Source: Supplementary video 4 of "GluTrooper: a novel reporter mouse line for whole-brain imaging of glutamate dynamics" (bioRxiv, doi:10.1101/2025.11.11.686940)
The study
The authors made a knock-in mouse carrying the glutamate sensor iGluSnFR3 at the ROSA26 locus, switched on by Cre. Crossed with Emx1-Cre, it is meant to put the sensor on the membrane of excitatory neurons. They test it in slices and in living mice.

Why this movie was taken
It belongs to the in vivo two-photon test. An awake, head-fixed mouse is imaged through a window over the right barrel cortex, 150-200 µm deep, while air puffs can be given to the left whisker pad (about 5 Hz, 80 ms pulses, for 10 s, after a 1-minute baseline). One panel, single channel: iGluSnFR3, brighter when extracellular glutamate rises. The black-purple-orange-yellow scale appears to be false colour for signal intensity. Stated acquisition: 9.8 Hz, 1000 x 1000 pixels, 50 x 50 µm. No clock, scale bar or stimulus mark is visible in the two frames seen; playback speed and the part of the recording shown are not stated.

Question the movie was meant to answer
Can iGluSnFR3 signal be followed at this scale in an awake mouse, and does it change over time or with whisker stimulation, and where?

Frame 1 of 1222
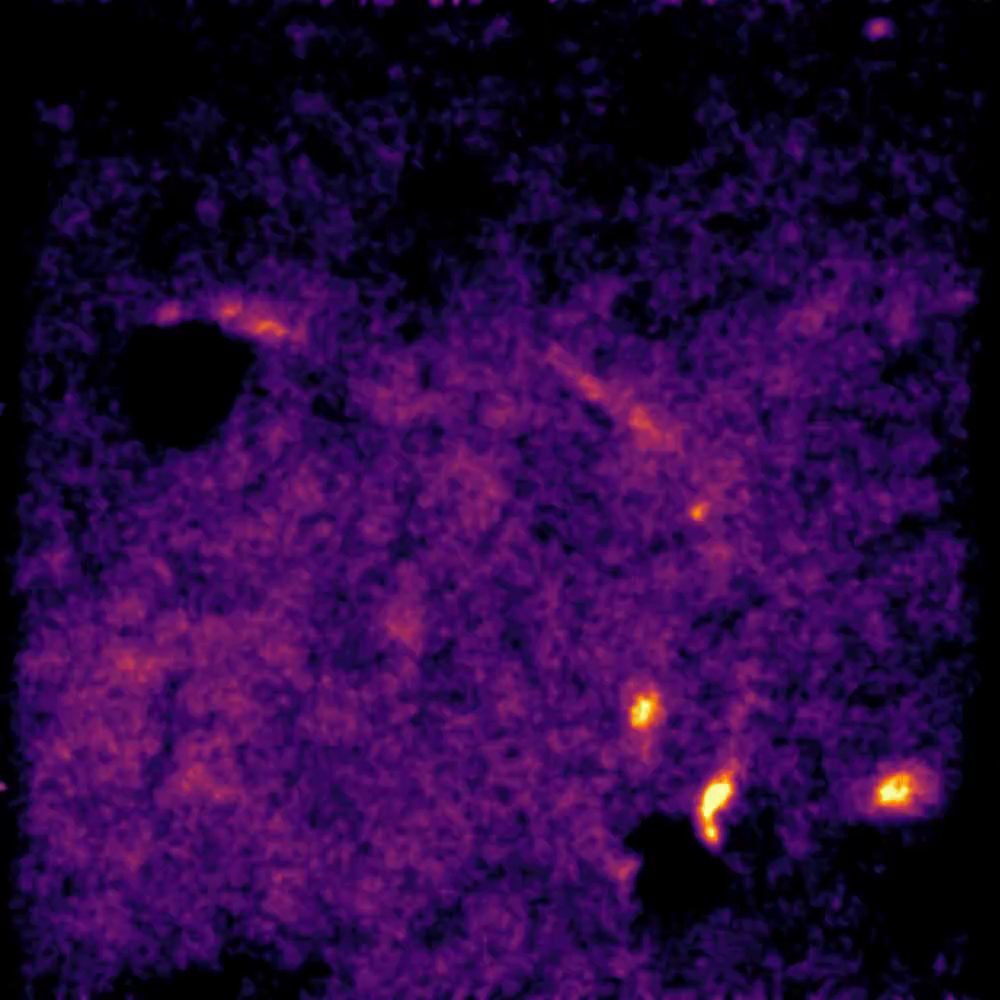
This is probably upper layer 2/3 of barrel cortex in an awake mouse, where pyramidal dendrites, spines and axons are packed into neuropil between cell bodies and capillaries. Whisker deflection normally reaches it through the brainstem, thalamus and layer 4. Axon terminals then release glutamate, which activates receptors on postsynaptic spines and is quickly cleared, mainly by astrocyte transporters. Emx1-Cre should put iGluSnFR3 on excitatory neurons' membranes, where it senses glutamate outside the cell, whichever axon released it. The experiment asks whether that signal changes spontaneously or with air puffs. At about 10 Hz, each frame pools many brief release events.

In this frame the neuropil carries a low, grainy iGluSnFR3 signal, consistent with sensor on many fine processes. One frame cannot separate resting glutamate from sensor density. A faint oblique streak is probably a dendrite or axon in the focal plane. The rounded void, about 6-7 µm across, lacks membrane sensor; it could be a capillary lumen, a nucleus or an unlabelled cell body. Bright patches beside this void and a second one, plus a few isolated micrometre-sized spots, may be sensor-rich processes, local glutamate or autofluorescent deposits. Only the glutamate explanation predicts rapid rise and decay. Whether the whiskers are being stimulated is unknown.

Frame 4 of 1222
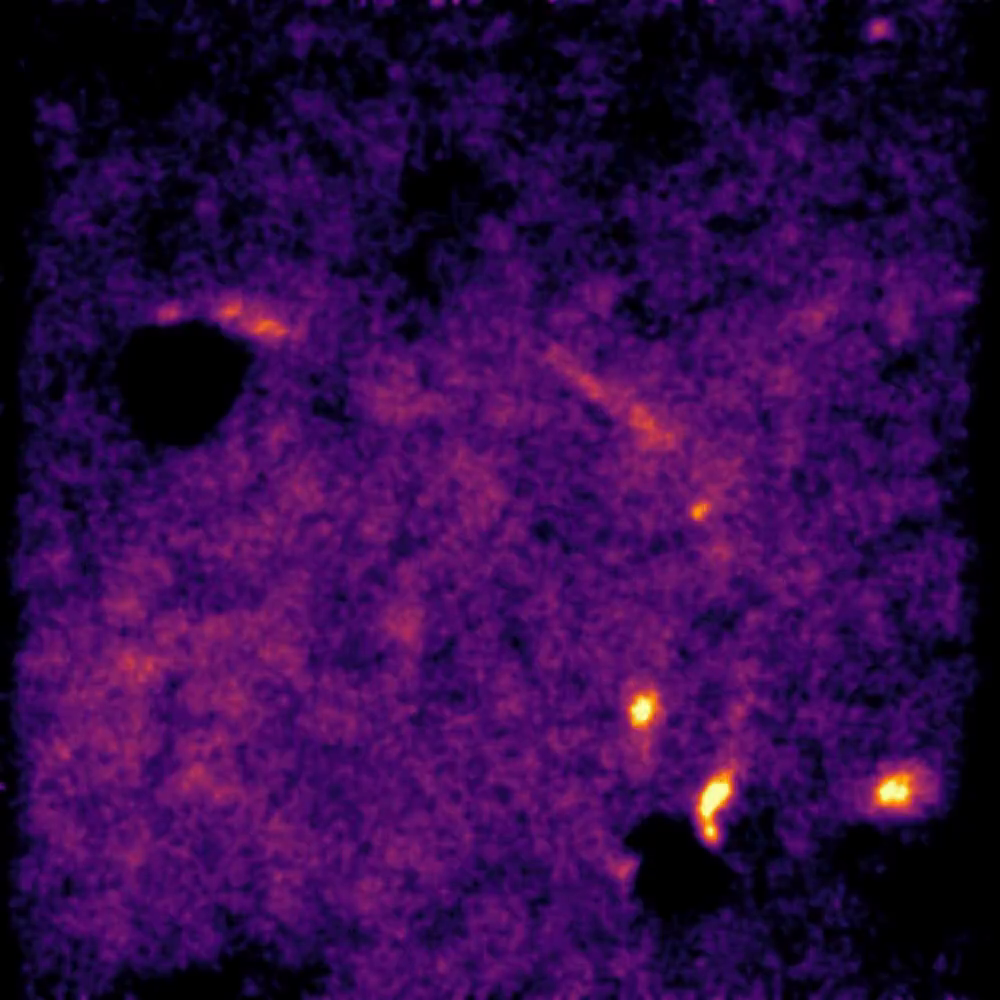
The neuropil shows a real but uneven rise in iGluSnFR3 signal: it roughly doubles in the dim tissue beyond the large void but gains only about 7% in the brighter neuropil and still less in the brightest patch. If this is glutamate, it would be release summed over many synapses, as in spontaneous activity of awake cortex, rather than one active site. A proportional glutamate rise should lift bright and dim tissue alike, though the dark end of the display may exaggerate the difference. A shift in focal depth or a start-up effect of the recording could look the same, so I would not call it an event yet.

The voids and the brightest patches and spots keep their places and nearly their intensity. In other work synaptic iGluSnFR signals decay over about 20 to 100 ms or more (PMC7255799), and three frames last about 0.3 s if none were skipped. But the grain of the neuropil is also largely preserved over these frames, so they probably share averaged data. Persistence therefore cannot yet separate release from dense sensor or autofluorescence. The oblique process brightens slightly too, probably with its surroundings.

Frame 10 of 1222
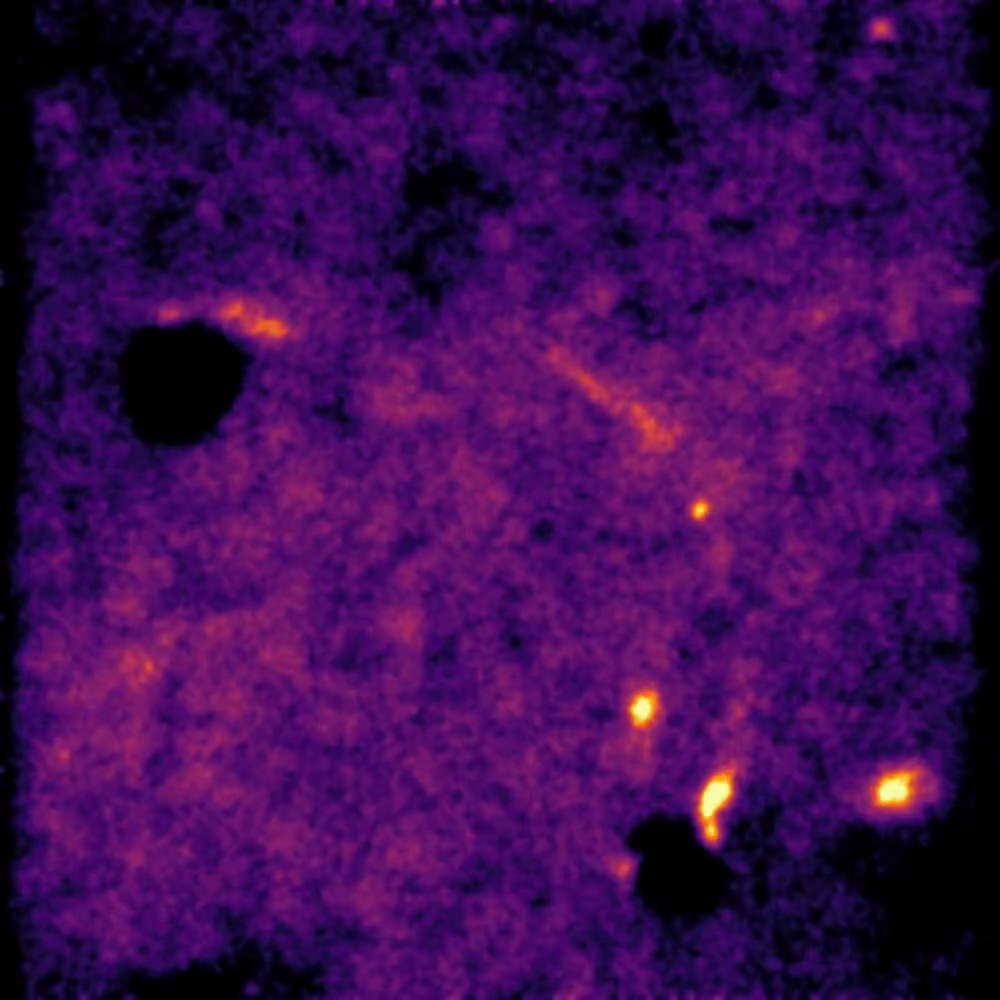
The neuropil continues its diffuse rise in iGluSnFR3 signal, by about 6% in the brighter part and by half again in the dim tissue around and beyond the oblique process, with no single site switching on. If glutamate causes it, many synapses would be releasing at low rates, with spillover and uptake nearly balanced. The grain smooths by roughly an eighth as the dark gaps fill, which suggests that frames are averaged. Averaging would slow any change and even out the grain, but it should not raise the mean, so something else must lift the signal: glutamate, settling of the tissue, or a dimmer start to the recording. If this is the start of an unskipped recording, it falls within the baseline, before any puffs.

The brightest spots still hold steady about 0.9 s into the movie. With averaging over such times, this cannot exclude release. The small spot near the oblique process becomes rounder and brighter, which could be local glutamate or a structure coming into focus. Some micrometre-sized dark gaps also persist, probably where unlabelled processes pass through.

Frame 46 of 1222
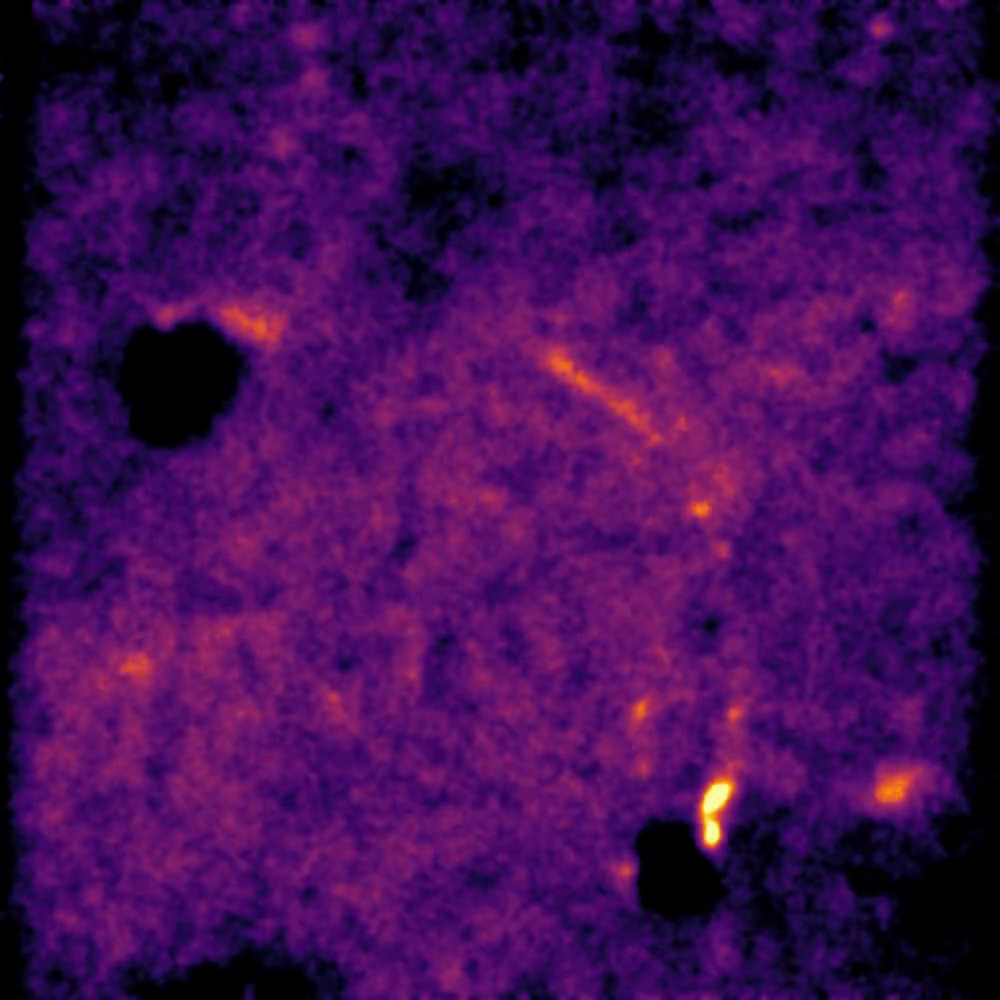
The tissue probably drifts slowly through the focal plane, while at least one site changes too fast to belong to that drift. Over about 3.7 s (if no frames were skipped), the patch to the right of the lower void loses about a third of its signal steadily, its side lobe disappears, the oblique process sharpens at the end nearer the upper void, and the upper void shrinks slightly. Glutamate could not reshape a void, but a gradually changing optical section could. Breathing, posture or slow brain movement in an awake mouse could do this.

The isolated spot above the lower void loses most of its signal within about 1.5 s, then partly returns as a thinner, elongated spot. If frames are averaged over a second or two, such a fall could be the end of a brief burst of glutamate release, though a small bouton or spine leaving focus would look similar. The spot near the oblique process first brightens for about a second, then loses about half its contrast. A spot also appears in the dim tissue beyond the upper void.

The diffuse rise I described earlier stops within about 0.6 s, and the neuropil then stays level, without a wave or burst.

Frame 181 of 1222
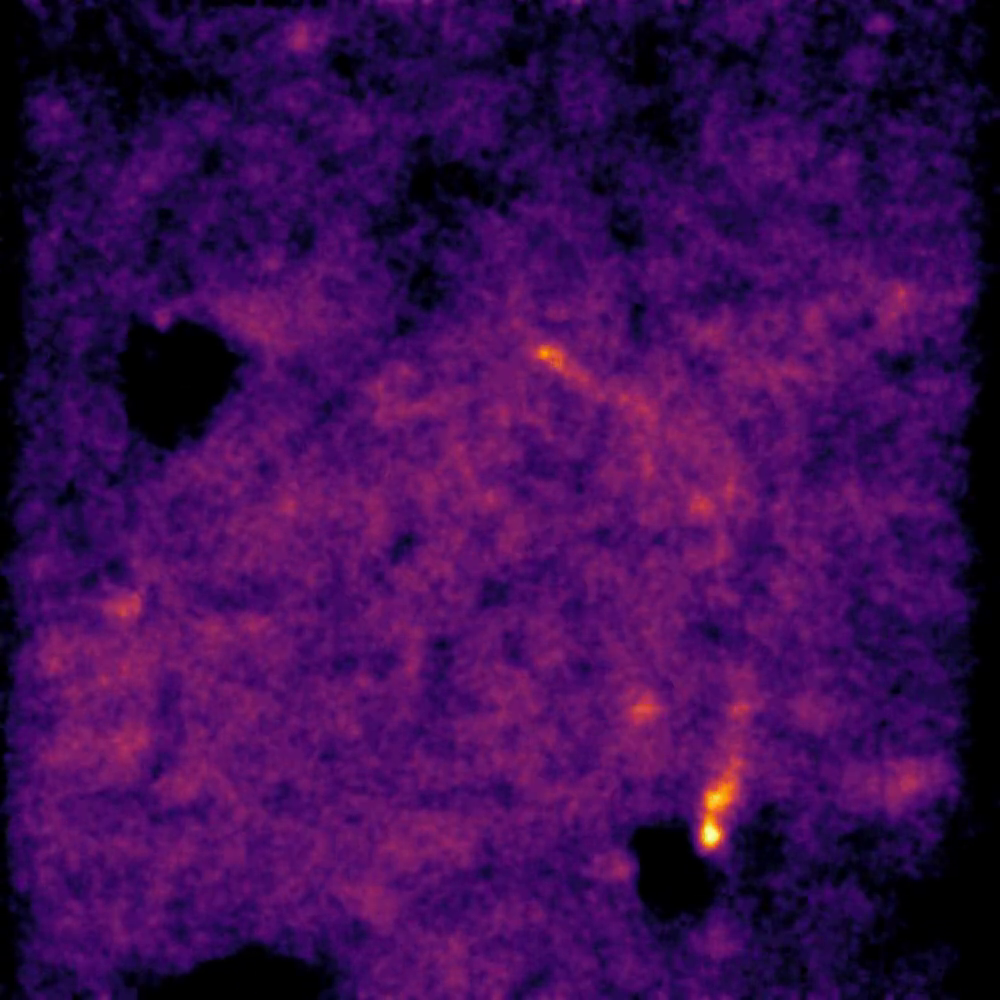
The cortex probably shows one burst of shared activity on top of a slow change of optical section. About 5.5-8 s into this 14 s interval (if no frames were skipped), the whole neuropil brightens by about 11% within roughly 2 s, in every part of the field, then falls back. Population activity in awake cortex could release glutamate at many synapses together; tissue movement could add to it. Near the peak, a spot at the edge of the neuropil beyond the oblique process flares for about 2 s to the brightest level of any changing site so far, without its neighbours, and vanishes. That is a good candidate for local glutamate.

The slow changes fit depth. The upper void shrinks by about a tenth and becomes notched, then partly recovers; the patch beside the lower void fades to a low, steady level; and the two bright lobes at the lower void merge into one tapering process, probably a single sensor-rich dendrite or axon, though autofluorescence remains possible. The oblique process keeps only the end nearer the upper void bright.

The spot above the lower void vanishes, returns strongly, vanishes and returns again. These changes are much faster than the drift, which favours repeated release, though small depth shifts could contribute.

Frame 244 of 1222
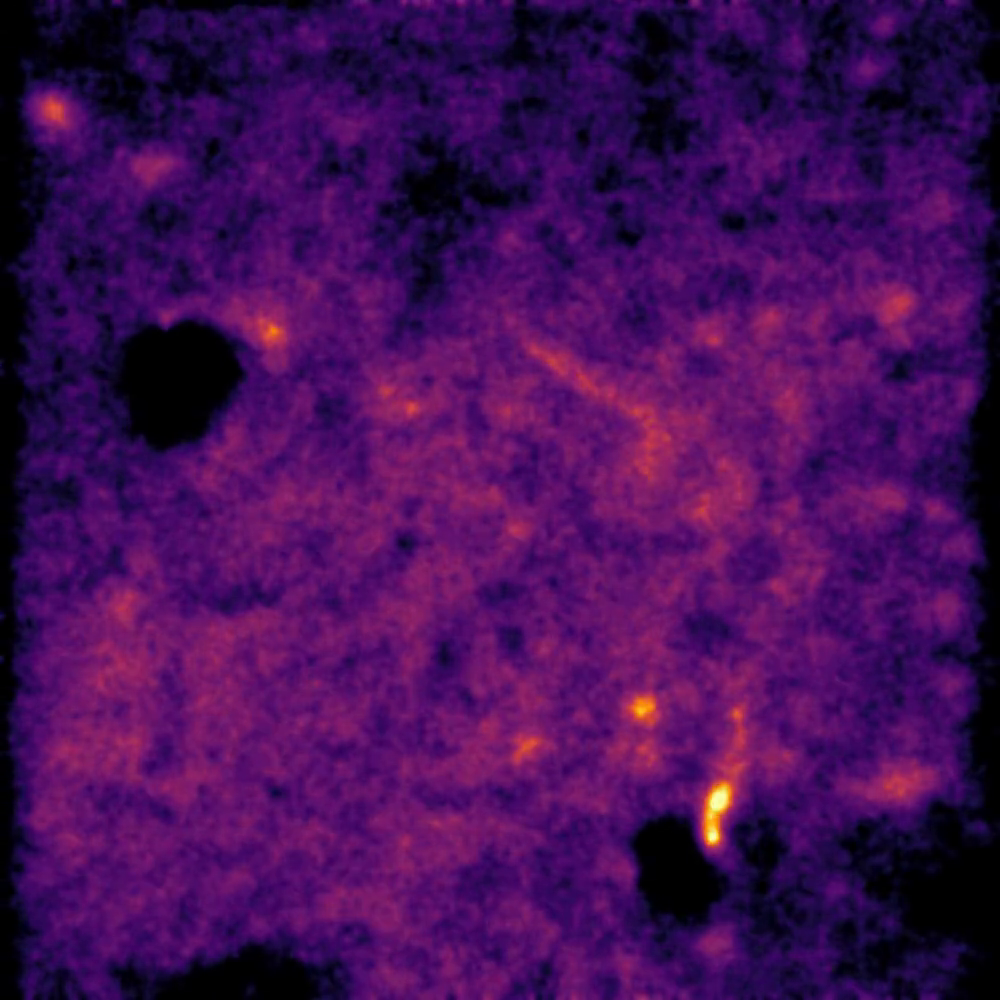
The cortex probably goes through a second burst of shared activity. Over about 6.4 s (if no frames were skipped), the neuropil first dims slightly, then brightens by about 11% over the last 2.5 s, in every part of the field. At the same time, the spot above the lower void returns strongly, several separated spots light up, including two beyond the upper void, and the patch on that void's rim sharpens to a point. Many more sites brighten than dim, which fits glutamate released at scattered synapses during common network activity better than one set of structures simply replacing another.

Movement still contributes. The tissue slips sideways by about half a micrometre at the start of the rise, the patch beside the lower void steps up, and the oblique process shows a bend at the end nearer the lower void. Both voids stay nearly the same size, so any change of depth is small.

A small mid-neuropil spot brightens for about 2 s and fades well before the shared rise, making it a good candidate for independent release. The spot above the lower void disappears while the upper void is still notched, then returns, so the void's shape does not predict it.

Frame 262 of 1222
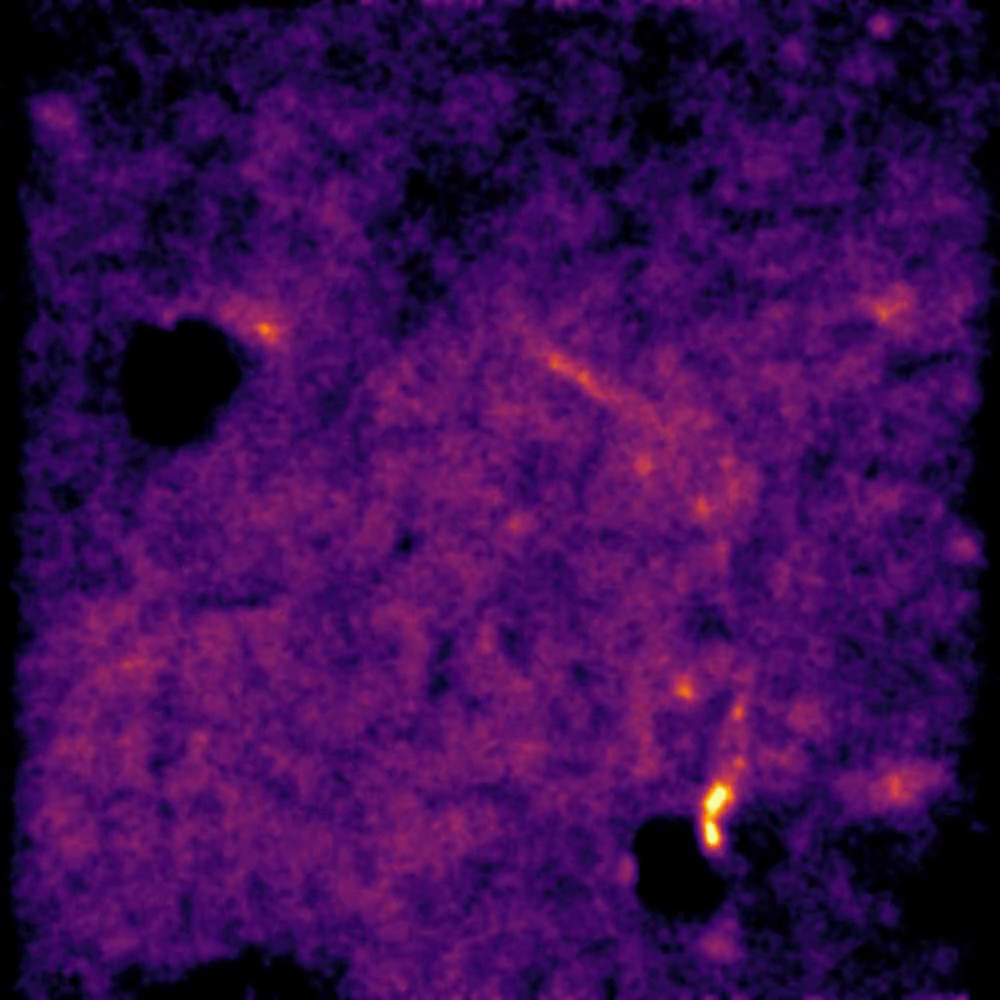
The shared rise in the neuropil ends, as expected if common glutamate release stops and uptake clears it. Over about 1.8 s (if no frames were skipped), the neuropil loses about 8% of its signal and the dim tissue about 14%, while the pair of spots beyond the upper void and the pair between that void and the oblique process fade. The upper void becomes blunter on its pointed side and the oblique process loses its bend, so the optical section also changes a little; this could add to the dimming, but the voids hardly change size.

The sites do not all follow the fall. The spot above the lower void fades as another appears about 2.5 µm away, and both are briefly visible. These are probably two boutons, spines or stretches of process with separate release, or at different depths, rather than one moving structure. A spot at the edge of the neuropil beyond the oblique process, the place that flared earlier, brightens for about 1.5 s and fades again, making it a good candidate for recurrent release. If frames are averaged, the true events could be much shorter.

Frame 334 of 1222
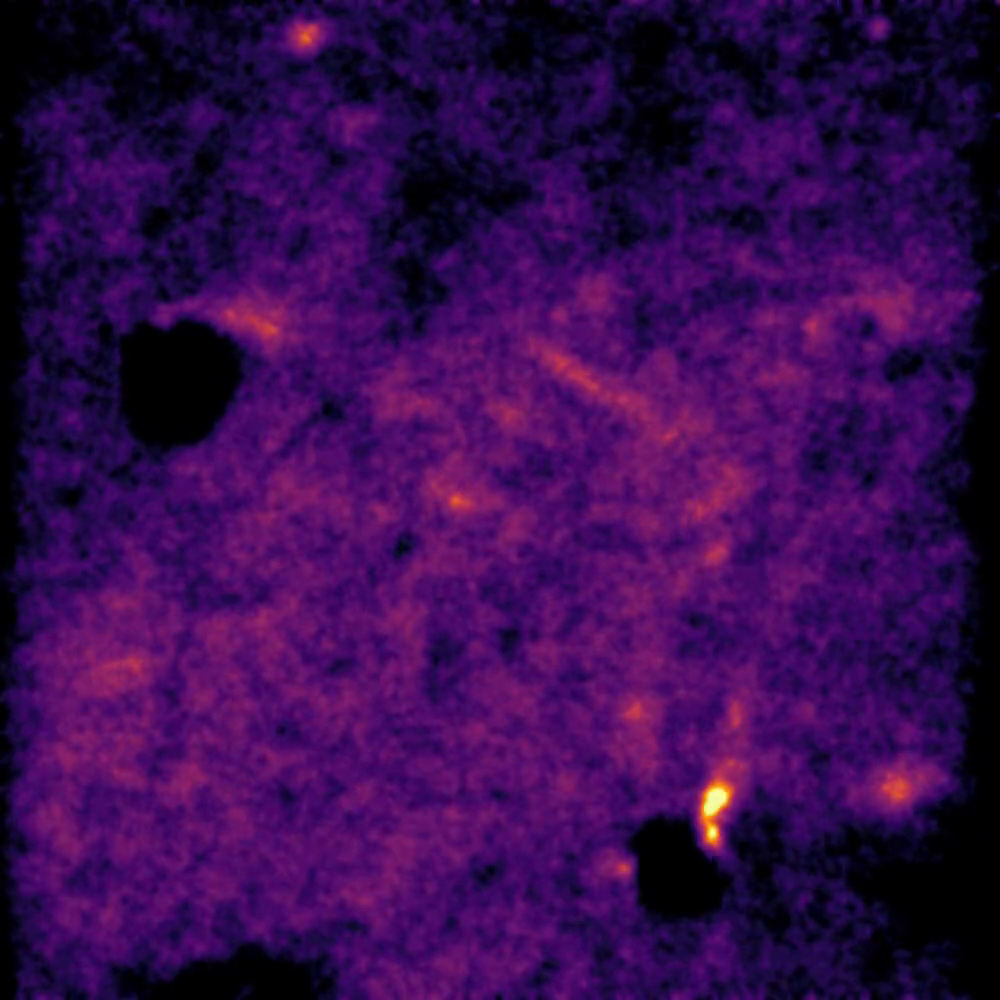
Scattered sites probably receive brief, spontaneous glutamate release while the tissue stays close to one optical section. Over about 7.3 s (if no frames were skipped), both voids change outline only slightly and the oblique process stays visible, yet small spots light up at different times. One, in the neuropil between the oblique process and the nearest edge, flares and falls to a faint remnant within about 2.4 s. In the last 2.4 s, a mid-neuropil spot, at the place that flared once before, and one in the dim tissue beyond the upper void appear. This staggered timing fits independent synapses better than shared movement, though submicrometre focal shifts remain possible. Frame averaging over a second or two would stretch brief events to these durations.

Above the lower void, the neighbouring spot fades and the first spot, about 2.5 µm away, lights up about 3 s later for some 1.5 s, then dims. That gap supports two separate sites.

The tapering process stays bright, as expected for dense sensor or autofluorescence. The neuropil sinks by about 4%, with no further shared surge.

